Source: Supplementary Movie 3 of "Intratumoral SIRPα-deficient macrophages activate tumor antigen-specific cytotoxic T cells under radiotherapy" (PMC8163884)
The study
The authors treat mouse colorectal (MC38) and pancreatic (Pan02, KPC) tumours with local X-rays in wild-type mice and mice lacking SIRPα, an inhibitory receptor on myeloid cells, and test how macrophages without SIRPα affect the tumour and its T cells.

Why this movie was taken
It is part of the in vitro tests of expanded CD8+ T cells. Lymphocytes from KPC tumours were cultured with Sirpα-/- bone-marrow-derived macrophages that had been loaded with antigen from irradiated KPC tumours. The resulting CD8+ T cells were then put with cultured KPC cells at 1 KPC cell to 3 T cells. One greyscale transmitted-light view with black side borders; no fluorescence colour is visible and no marker is stated for this movie. Images were captured every 10 s over 3 h, but how much of this the file covers, and whether it is one continuous field, is not stated. No clock, labels or scale bar are visible in the first and last frames.

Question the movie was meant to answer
How do the tumour cells and the T cells behave while they are cultured together, and does either change over time?

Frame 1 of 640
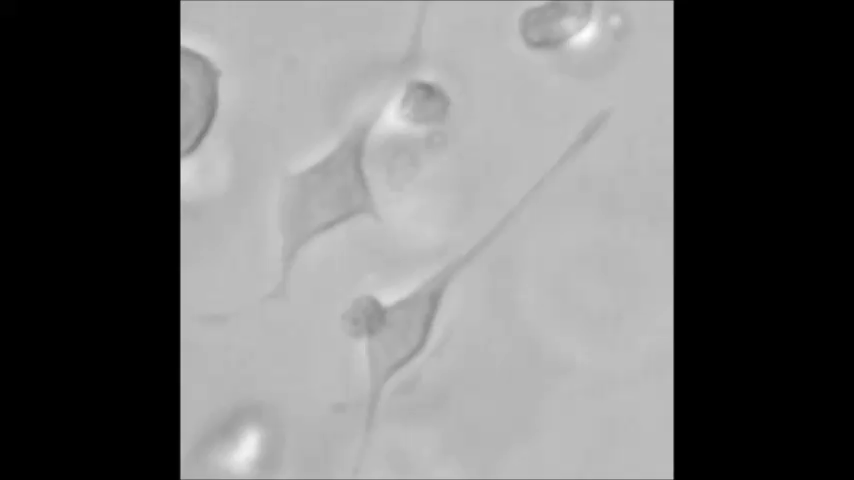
This culture brings KPC pancreatic tumour cells together with CD8+ T cells expanded on antigen-loaded Sirpα-/- macrophages, three T cells per target, and asks whether the T cells recognise and harm them. In other work, a cytotoxic T cell crawls over a target, scanning its MHC class I with the T-cell receptor. If it finds its peptide, it stops, builds a synapse and releases perforin and granzymes there, or engages Fas, and the target typically rounds up, blebs or swells within minutes to hours.

At the start, two central cells, presumably KPC, look alive and firmly attached: their flat, smooth-edged bodies are drawn out into tapering processes, one very long, which needs intact adhesions and a working cytoskeleton. Smaller compact cells, probably T cells, already lie close to them. One overlaps the edge of the lower tumour cell and another sits against the upper one's flank. Neither target shows blebbing or retraction, so any contact is either recent or has not yet caused visible damage. One frame cannot separate a synapse from a passing touch or a cell resting on top. The large rounded cell at the field's edge could be a dividing, loosely attached or dying tumour cell; without a marker, these identities rest on shape.

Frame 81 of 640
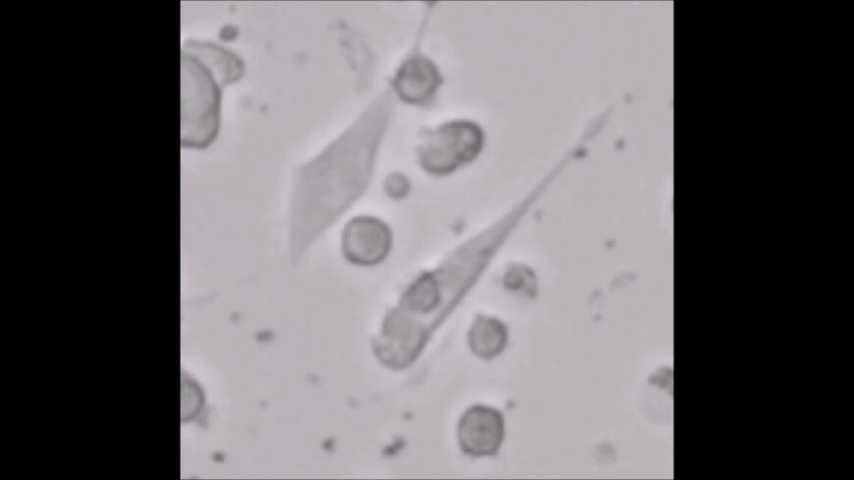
The T cells are searching actively, and several settle on targets. Most newcomers stretch and crawl past with a leading end and a trailing tail, the shape of scanning lymphocytes. At least two climb onto the large rounded cell at the field's edge from about frame 31: one stays docked on its flank, while the outline of another flattens until it merges with the big cell's rim. The cell on the lower tumour cell has stayed since the first frame, carried along as that target's body shifts toward its long process. Such lasting contacts fit synapses better than passing touches, though neither antigen recognition nor granule release is visible. By the end a second, ruffled cell overlaps the lower target's rear.

Both spindle-shaped tumour cells are meanwhile losing attachments. The lower one draws in its rear process, and the upper one loses its side corner and most of its lower process, while its upper process thins to a thread where a compact cell settles at about frame 51. Neither blebs or rounds up, so ordinary migration could explain this as well as early injury. The cell first seen at the upper target's flank soon left, so that contact was brief at most.

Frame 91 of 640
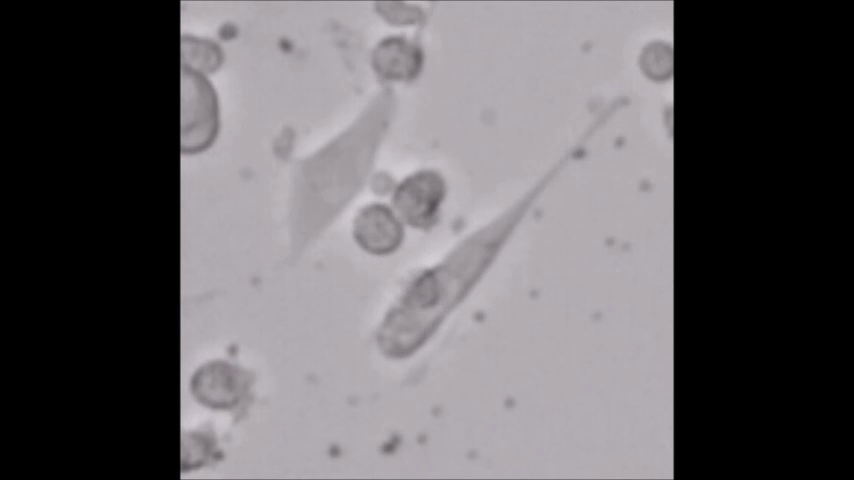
The T cells keep sampling their surroundings, and the lower tumour cell now appears to carry two lasting contacts. The compact cell on its body has not let go, and the ruffled newcomer at its rear first bulges out as a separate rounded cell, then flattens until its outline nearly merges with the target's. That fits an actin-driven spread over or under the tumour cell, as in synapse formation, but crawling across it would look similar. The target stays elongated, with no blebbing or swelling, so no lethal hit is evident.

Beside the upper tumour cell, a ruffling lymphocyte throws out protrusions and pulls up against a smooth round cell and a small round body, so it meets neighbours rather than the target. The cell on the upper process shifts outward, another arrives farther along, and the tumour cell's tip becomes blunter, perhaps from local retraction. Three compact cells beside the lower target leave without engaging it; their rounded shapes and shared direction suggest drift as much as crawling.

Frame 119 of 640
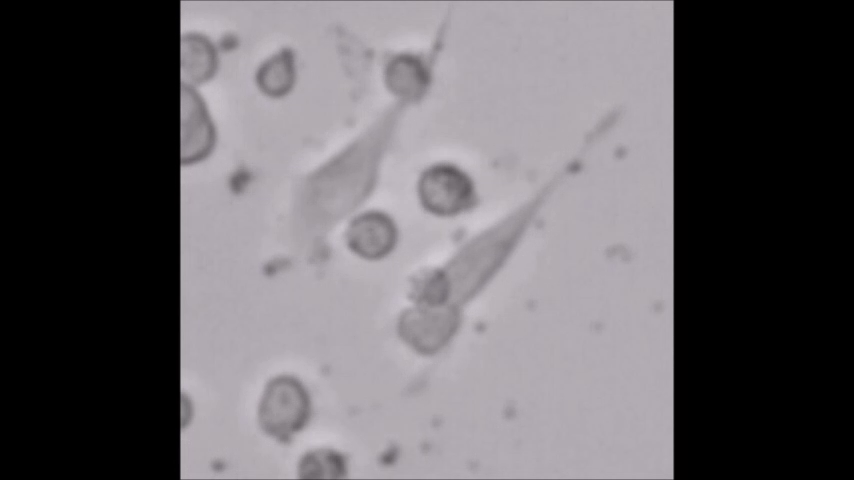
The T cells are slowing down. Most of those in view, which earlier crawled in long, polarised shapes, have rounded up, and their typical step between frames falls to about a quarter of what it was at the start. Cells touching nothing round up too, so a stop signal from the T-cell receptor cannot be the whole cause; in other work, cooling below 32 °C makes T cells round up and stop crawling (PMC13147160).

The two T cells on the lower tumour cell stay in contact. The rear one regains its own outline, pushes out irregular lobes, then rounds into a broad body marked off from the target by a notch. This weakens the case that its earlier flattening was a stable synapse, although a bulge of the target's own rear cannot be fully excluded. The compact cell holds its place while its outward side ruffles. The target looks shorter and narrower, probably from rear contraction, yet shows no clear blebbing or swelling.

Near the upper tumour cell, the ruffling lymphocyte briefly reaches toward the target's flank, then rounds up and moves off, as in a failed scan. That tumour cell tapers again into its process, right up to the attached lymphocyte, so the blunt tip noted earlier was not lasting retraction.

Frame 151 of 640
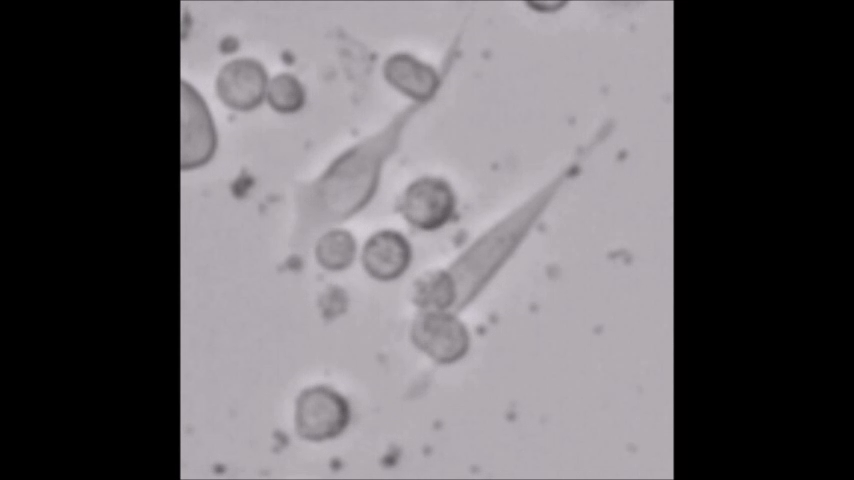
The upper tumour cell is drawing its body together. Its broad, flat centre becomes a thicker, sharply bounded oval, while the process toward the attached lymphocyte narrows to a thin neck and a flat skirt remains at the opposite end. Probably actomyosin contraction is pulling in spread cytoplasm, as happens in a migrating cell or in one beginning to lose adhesion; a small focus change could add to the sharper edge. It shows no blebbing or swelling, so this is not evidence of a lethal hit.

The lymphocyte on that process stays there throughout, but it stretches, becomes two-lobed and ends as a smooth oblong body beside the process, which continues past it. That is a lasting association with a restless cell, more like probing than a settled synapse. A small round cell settles near the tumour cell's lower end without clearly engaging it.

On the lower target, both contacts persist. The rear cell changes shape repeatedly before rounding up with a clear outline of its own, strengthening the view that it is a separate cell, and the target remains elongated and intact.

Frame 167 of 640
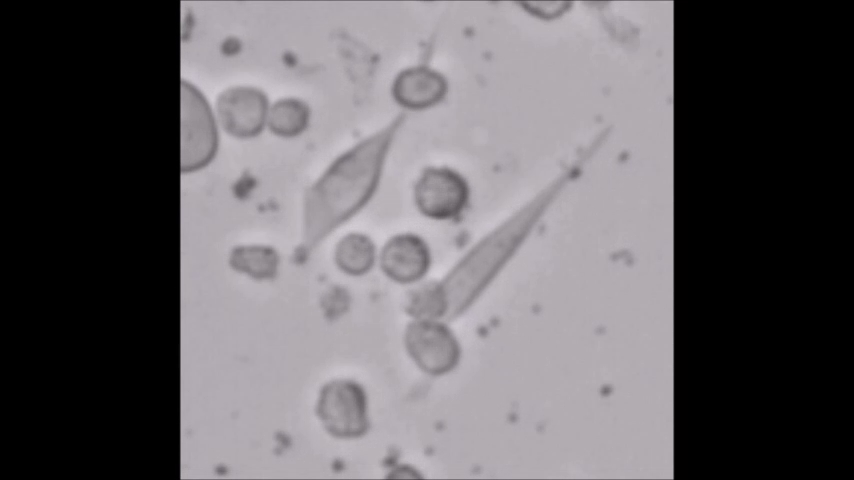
The lymphocyte on the upper tumour cell's process is probing again rather than settling into a fixed synapse. It breaks from its smooth oblong form into ruffled lobes, pushes out a broad protrusion, then rounds into a smooth oval straddling the process where the tumour cell tapers. The thin thread beyond shifts with it, which suggests that the two are adhering or that the lymphocyte is tugging, though the tumour cell could be moving its own process.

The upper tumour cell tightens into a clean spindle as its neck fills in and its flat skirt narrows to a point at a small dark body. Probably tension between two remaining anchors is straightening its edges. Held adhesions and no blebbing argue against rounding-up death so far.

On the lower target, the compact lymphocyte becomes paler and more crenated and overlaps the body less, so its contact may be loosening. The target slims and extends slightly backward, still intact. The two round cells near the upper target move off together, consistent with drift.

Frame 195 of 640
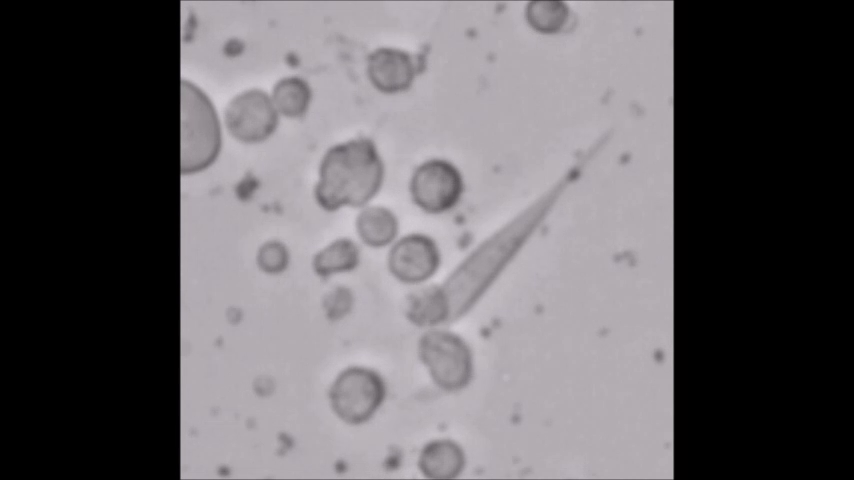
The upper tumour cell now loses its anchorage and rounds up, the first strong candidate for T-cell damage. Its lower tip pulls in to a blunt knob, then its upper process thins to a thread and is withdrawn. The shortened body finally breaks into lobes, which look like blebs: membrane bulging where contractile cortex pushes cytoplasm outward. Earlier tightening into a spindle was thus probably a prelude to detachment. Apoptosis after cytotoxic attack fits, but mitotic rounding or simple detachment remain possible, and no granule release or membrane rupture is visible.

The lymphocyte long associated with its process ends up apart from the body, beside the process remnant. Another cell touches the lower tip just before it retracts, and a larger one nears the flank during retraction and then backs away, so the responsible contact, if any, cannot be singled out.

The lower target stays elongated. Its crenated lymphocyte remains attached, but the rear cell separates completely, confirming it was a distinct cell without a permanent synapse.

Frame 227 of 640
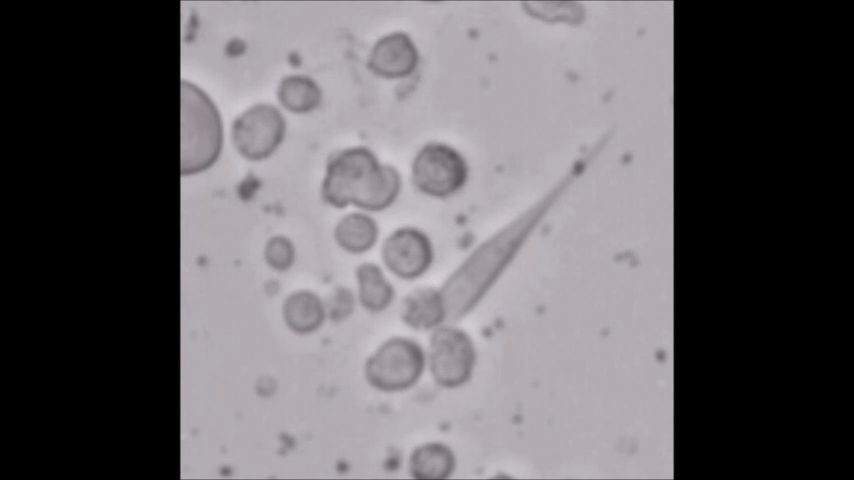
The detached upper tumour cell now blebs more clearly, which strengthens the case for injury but does not prove death. Its flank pushes out a smooth, pale, rounded lobe that grows steadily into a broad bulge with a notch beneath it, while a small bulge on the opposite shoulder appears and shrinks back. That fits pressure forcing cytoplasm out where membrane or cortex has weakened, while the cortex still contracts elsewhere. The cell neither re-spreads nor bursts. No other cell is seen arriving to form the lobe, though uneven division or a lobe of a surviving, loosely attached cell remains possible.

A small round cell lies close against the body's underside as the lobe starts, until about frame 207, then a gap opens. Later the large ruffled neighbour points a short tip at the lobe without holding on. The lymphocyte once on the process stays beside the remnant. A late hit from either neighbour is possible, but retraction began before the small cell closed in, so any T-cell damage was probably delivered earlier.

The lower target stays elongated and anchored, despite its persistent crenated partner. A ruffled lymphocyte crawls toward that pair, changing from teardrop to two-lobed, without reaching the target.

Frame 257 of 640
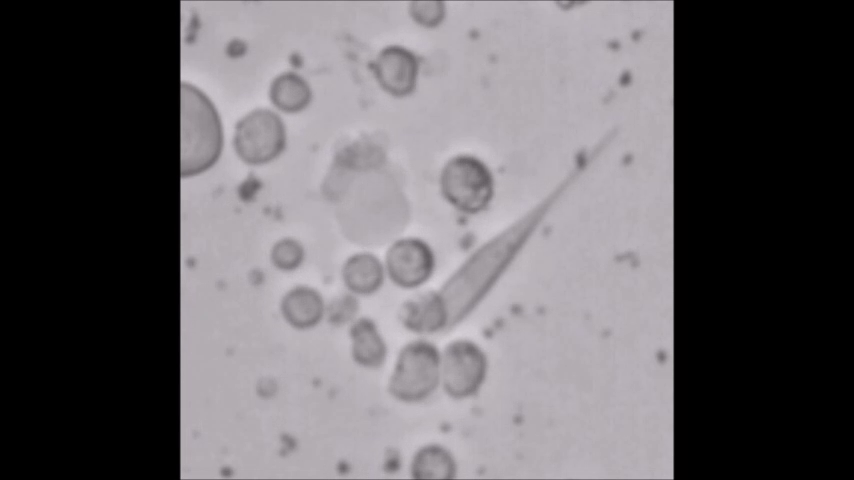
The upper tumour cell dies by lysis. Its blebbed body holds a crisp outline at first, then abruptly loses contrast. Pale, smooth lobes balloon out in several directions and give way to one large, nearly transparent bubble beside a grainy remnant, probably condensed nucleus and collapsed cytoplasm. Fading means its refractive index is approaching that of the medium, as expected when the plasma membrane becomes leaky, water enters and cytosol escapes, while membrane freed from the cortex inflates. This rules out the mitosis or simple detachment I left open earlier.

Retraction and blebbing before swelling fit apoptosis turning lytic. In other work, granzyme B or caspase-3 can cleave gasdermin E and open such pores, but unaided secondary necrosis looks similar. No lymphocyte is attached at the rupture, so T-cell killing remains an inference from earlier contacts; a round neighbour ends up farther away, perhaps pushed by the balloon.

The lower target remains elongated beside its crenated partner, and the ruffled lymphocyte crawls away without engaging it.

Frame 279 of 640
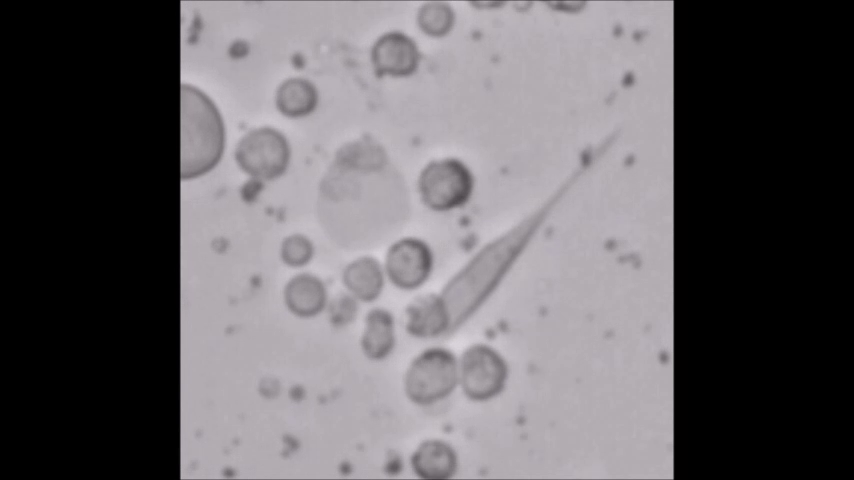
The dead tumour cell settles into a swollen ghost. Its separate lobes merge into one smooth balloon early in the interval, which then barely enlarges, while the grainy remnant persists as a cap. With the cortex no longer holding the membrane, the lobes can fuse into a single sac. Swelling probably stops because leakage has equalised osmotic pressure across the membrane. The envelope has not visibly fragmented, so lysis here means loss of the permeability barrier, not complete disintegration; in other work, the membrane protein NINJ1 drives that later break-up.

Live lymphocytes remain active without gathering on the corpse. The large ruffled cell near its flank briefly pushes out a protrusion away from it, rounds up and shifts closer, while the two-lobed cell bends and pivots toward the lower target without joining it.

That target stays elongated and anchored. Its pale, crenated partner hardly moves, so this contact may be unproductive, or the lymphocyte itself may be unhealthy; long contact alone has not brought visible death.

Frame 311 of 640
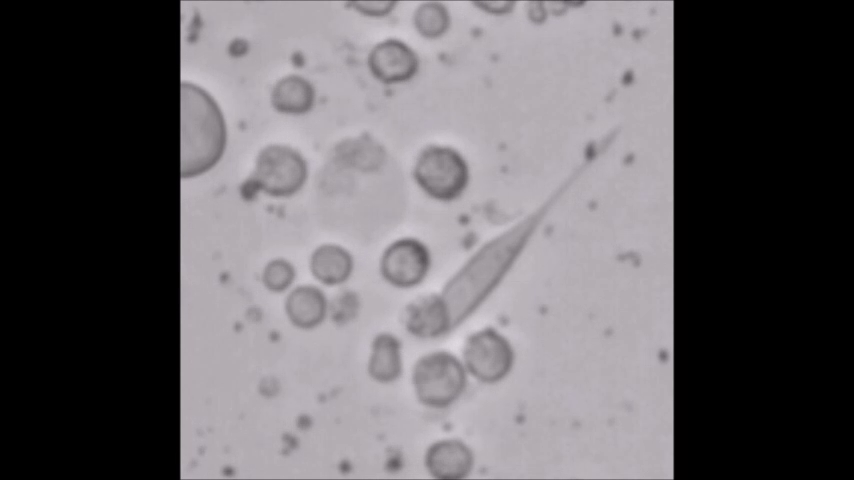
The dead tumour cell persists as an intact, leaky sac. Its balloon holds roughly the same size and remains faintly denser than the medium. Its rim softens and the grainy cap becomes a little paler, but the contrast of the sac fluctuates without a clear fall, so a slight focus change could explain this and further leakage is not shown. The larger round cell on its outer side moves closer, now stuck to a dark particle it met at the start of the interval, but does not clearly engage the corpse.

The two-lobed lymphocyte comes closest to joining the attack on the lower target. It swings round until one end reaches, or nearly reaches, the crenated partner, shortens, then turns away and ends bottle-shaped and farther off. That is a brief probe of a neighbouring cell at most, with no contact with the tumour cell itself. Of the two cells beneath the target, one shifts toward its rear and raises a small pointed protrusion, without visible contact.

The target remains elongated, anchored and free of blebs, and its crenated partner stays put, so this long contact still looks unproductive.

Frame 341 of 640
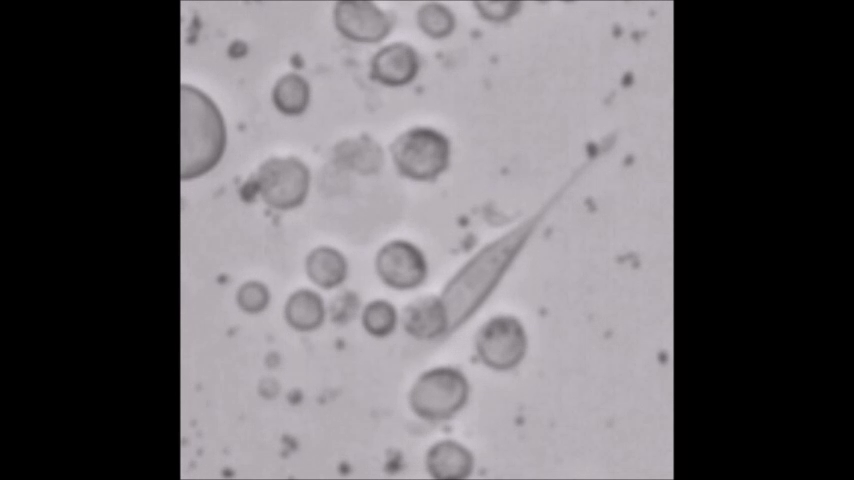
A few lymphocytes keep probing, but no new attack develops. The bottle-shaped cell, which I had described as turning away, loses its neck, passes through an irregular and then an oval form, and rounds up beside the crenated partner of the lower target. It still does not reach the tumour cell itself. The two cells beneath that target part from each other, and the one with the pointed protrusion withdraws it and rounds up, so its approach came to nothing.

The large ruffled cell now closes in on the corpse. It ruffles on the spot, then shifts late in the interval until its scalloped edge lies almost against the grainy remnant. This could be chance crawling or sampling of debris; no engulfment is visible. The corpse's balloon is hard to see, but its outline stays complete and its interior still differs slightly from the medium, so the envelope persists and some contents may remain.

The lower target stays elongated and anchored without blebs, so its crenated partner's long contact remains without visible effect.

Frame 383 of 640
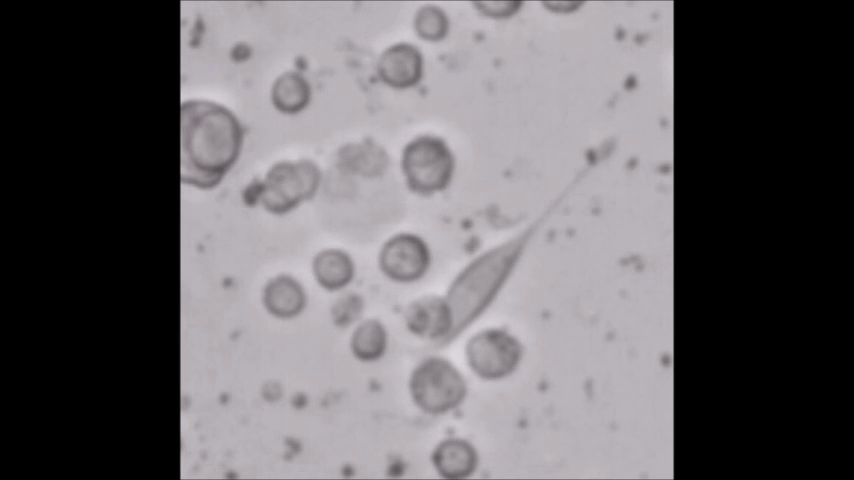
Two more cells now change shape abruptly, in a way that resembles the first tumour cell's blebbing. The very large rounded cell at the field's edge, probably a loosely attached KPC cell, stays smooth for most of the interval, then late on becomes multilobed, with a broad rounded contour inside its outline. Sudden blebbing as contracting cortex drives cytoplasm outward would explain this, though an overlapping lymphocyte could give the inner contour. The cell tethered to the dark particle also roughens, then splits into overlapping lobes. That suggests apoptosis, but its identity is uncertain, and no clear lymphocyte contact precedes the change.

The lower target remains anchored and unblebbed, although its body becomes somewhat shorter and broader. Its crenated partner looks clumpier, which again raises doubts about that lymphocyte's health. The former bottle-shaped cell lingers beside this partner, then leaves, while the two cells beneath draw together near the target's rear without a clear synapse. The large ruffled cell backs away from the corpse, so its approach was brief. The corpse's pale balloon is still discernible, confirming that its envelope persists.

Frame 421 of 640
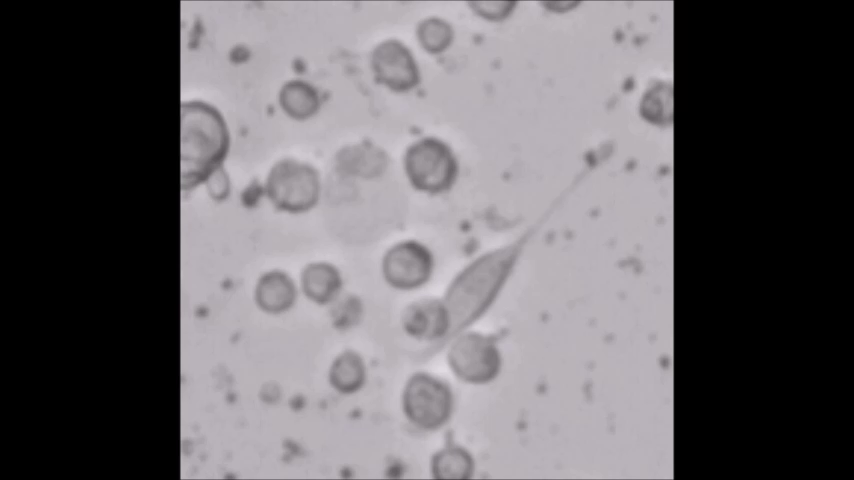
A T cell now closes on the lower tumour cell's rear flank, the clearest new approach to this target for some time. Of the two cells beneath it, one moves in late until its rounded margin meets or overlaps the target's edge, with a small protrusion on its trailing side, like a crawling lymphocyte's tail. The other backs off. There is no flattening or spreading to indicate a synapse, and the target stays anchored and unblebbed, with a faint rear extension still visible. Its crenated partner remains clumped and fixed in place.

The tethered cell corrects my earlier suggestion of apoptosis: its lobes merge, it stretches toward the dark particle, then becomes a single roughly rounded cell, so the change was reversible and more like active cortical remodelling. The very large edge cell also loses its multilobed look early on, but later pushes out a pale oval lobe that persists. A bleb formed by cortical contraction fits, perhaps from early injury, though no attacker is visible and part of the cell lies out of view. The corpse is essentially unchanged.

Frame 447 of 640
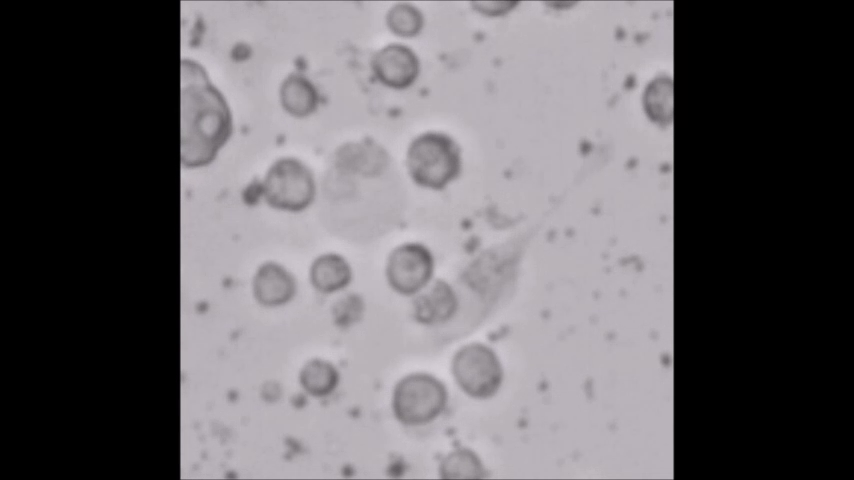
The second tumour cell dies, abruptly and by a different course from the first. It stays a sharply outlined, anchored spindle for most of the interval, then within a few frames loses contrast, broadens into a pale envelope and leaves a grainy region, probably the nucleus and collapsed cytoplasm. Its long process fades in place rather than retracting. This fits sudden loss of the membrane barrier, with water entering and cytosol escaping, without the earlier rounding or blebbing. Perforin damage or gasdermin E pores could do this, as could necrosis from another cause.

The T cell at its rear flank had already pulled away before the collapse, so it may have delivered a hit and left. The crenated partner was still attached, and shifts as the target swells; my calling its long contact unproductive was premature, though neither cell can be credited.

The large edge cell loses its oval lobe, then becomes multilobed with a ring-like inner contour, consistent with continuing blebbing or a vacuole.

